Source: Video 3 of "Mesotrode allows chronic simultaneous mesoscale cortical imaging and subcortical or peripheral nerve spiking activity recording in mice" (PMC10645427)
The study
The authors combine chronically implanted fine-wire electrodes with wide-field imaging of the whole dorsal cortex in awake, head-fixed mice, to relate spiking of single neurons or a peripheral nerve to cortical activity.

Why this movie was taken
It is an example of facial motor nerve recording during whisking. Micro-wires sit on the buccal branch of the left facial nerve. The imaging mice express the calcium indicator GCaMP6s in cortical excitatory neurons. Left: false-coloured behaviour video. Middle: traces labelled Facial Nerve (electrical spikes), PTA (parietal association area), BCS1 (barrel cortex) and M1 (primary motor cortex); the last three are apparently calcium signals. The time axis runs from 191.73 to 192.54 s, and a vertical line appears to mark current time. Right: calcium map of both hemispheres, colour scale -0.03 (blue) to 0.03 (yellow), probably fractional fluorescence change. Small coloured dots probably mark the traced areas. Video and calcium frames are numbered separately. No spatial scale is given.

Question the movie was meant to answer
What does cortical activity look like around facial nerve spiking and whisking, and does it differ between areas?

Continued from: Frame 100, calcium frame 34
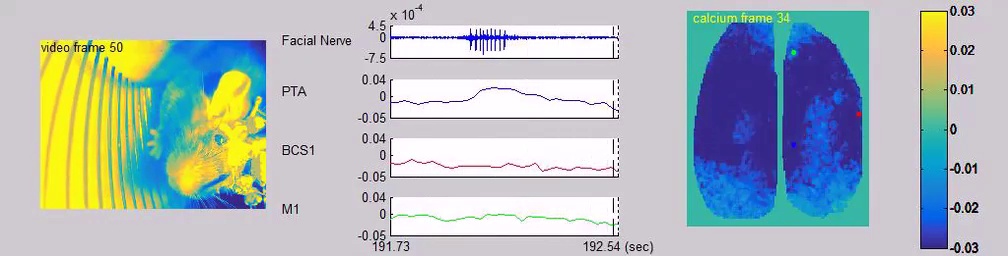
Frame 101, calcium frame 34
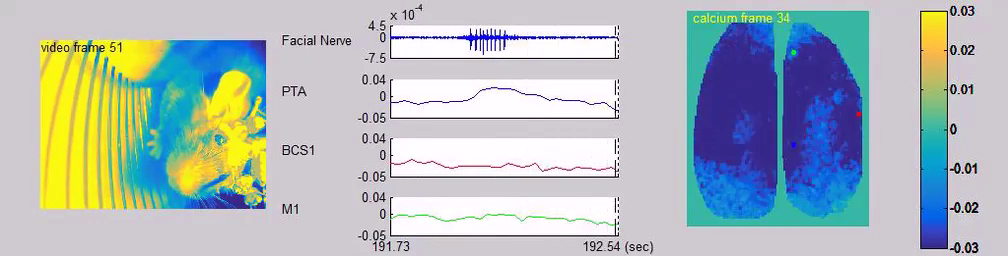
The facial nerve stays quiet to the end of the sweep, about 0.4 s after its burst, and the mouse's paw, eye and whiskers hold still. Only the face video has advanced, by roughly 16 ms, and the calcium map is the same sample as before, so this step says nothing new about the cortex. The whiskers made one forward stroke of about 15° around the start of the nerve burst and have stayed within a few degrees of rest since, so this is a single twitch-like whisk, not a rhythmic bout.

The sweep ends while PTA's trace is still falling, so the last trough and any rebound go unseen. My suggestion that this low fits an 11 Hz blood pulse therefore remains untested.

Across this one sweep, the bilateral parietal rise, brightest at PTA, is the clearest cortical response around the whisk and nerve burst, while BCS1 shows none and M1 only a slight lift during the burst. One event cannot show whether that link is consistent or causal.

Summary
Facial motor axons carry brainstem commands to whisker-pad muscles, while cortex influences those circuits and receives whisker feedback. Here one nerve's spikes are paired with GCaMP6s signals from cortical excitatory neurons and a face video.

From 191.73 to about 191.97 s the nerve is quiet and the whiskers rest, while cortical signal fluctuates across both hemispheres, roughly every 0.09 s. Low-amplitude nerve activity then appears, the whiskers sweep forward about 15° between about 191.98 and 192.04 s, and they swing most of the way back by about 192.07 s. Nine large spikes run from 192.01 to 192.14 s, starting after the sweep begins and outlasting it. Parietal cortex rises almost simultaneously on both sides, brightest at PTA, peaking near 192.1 s and spreading into posterior cortex. BCS1 shows no clear response, and M1 changes only slightly.

After the burst, PTA returns near baseline by about 192.3 s. That is fast for GCaMP6s, so blood absorption probably hides some remaining calcium. Frontolateral lows repeatedly deepen and partly recover, ending at 192.5 s in the broadest low, which also takes PTA below its starting level. The whiskers make no second stroke.

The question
The movie answers for a single whisk. Cortical activity differs between areas: parietal cortex rises as the whiskers protract and the large spikes begin (calcium frames 13–15), is still visible at frame 20 and nearly gone by 25–27. BCS1 stays almost flat, and M1's small changes largely follow shared fluctuations. The parietal gain is nearly as large in the mirror cortex (about 0.025 against 0.028 at PTA). Calcium frames 1 and 11 show no comparable focus beforehand.

Calcium steps of about 24 ms, video steps of about 16 ms and GCaMP6s kinetics leave the order of PTA, nerve and whisker unsettled. One event cannot establish consistency or causation, and blood signals probably contaminate the map, especially in the late lows (frames 29–34).

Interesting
1. Parietal cortex rises on both sides during a whisk without a clear BCS1 rise. It may carry a movement-related or arousal signal rather than touch. Stimulating posteromedial cortex near PTA moves the whiskers forward on both sides in other mice (PMC5798595), so a motor role is plausible. Confidence: moderate for the difference, low for the source, because the BCS1 site lies at the map's edge. Average many whisks, with and without silencing whisker feedback, while tracking whiskers and pupil.

2. Cortical signal fluctuates at 11–12 Hz, too fast in its falls for GCaMP6s decay, and does so with or without whisking. Heartbeat-driven blood absorption is likely, though the fluctuation is spread through the cortex and not confined to visible vessels. Confidence: moderate. Record the pulse and calcium-independent reflectance or fluorescence simultaneously.

3. The whiskers begin to move about 30 ms before the first large spike, and the large spikes, about 15 ms apart (roughly 65 Hz), continue while the whiskers return. One or a few motor units probably fire repetitively, and smaller units or another nerve branch may start the stroke. Confidence: moderate for few units, low for their role, since clock alignment is uncertain. Sort the spikes, and record protractor and retractor muscle activity with high-speed video.

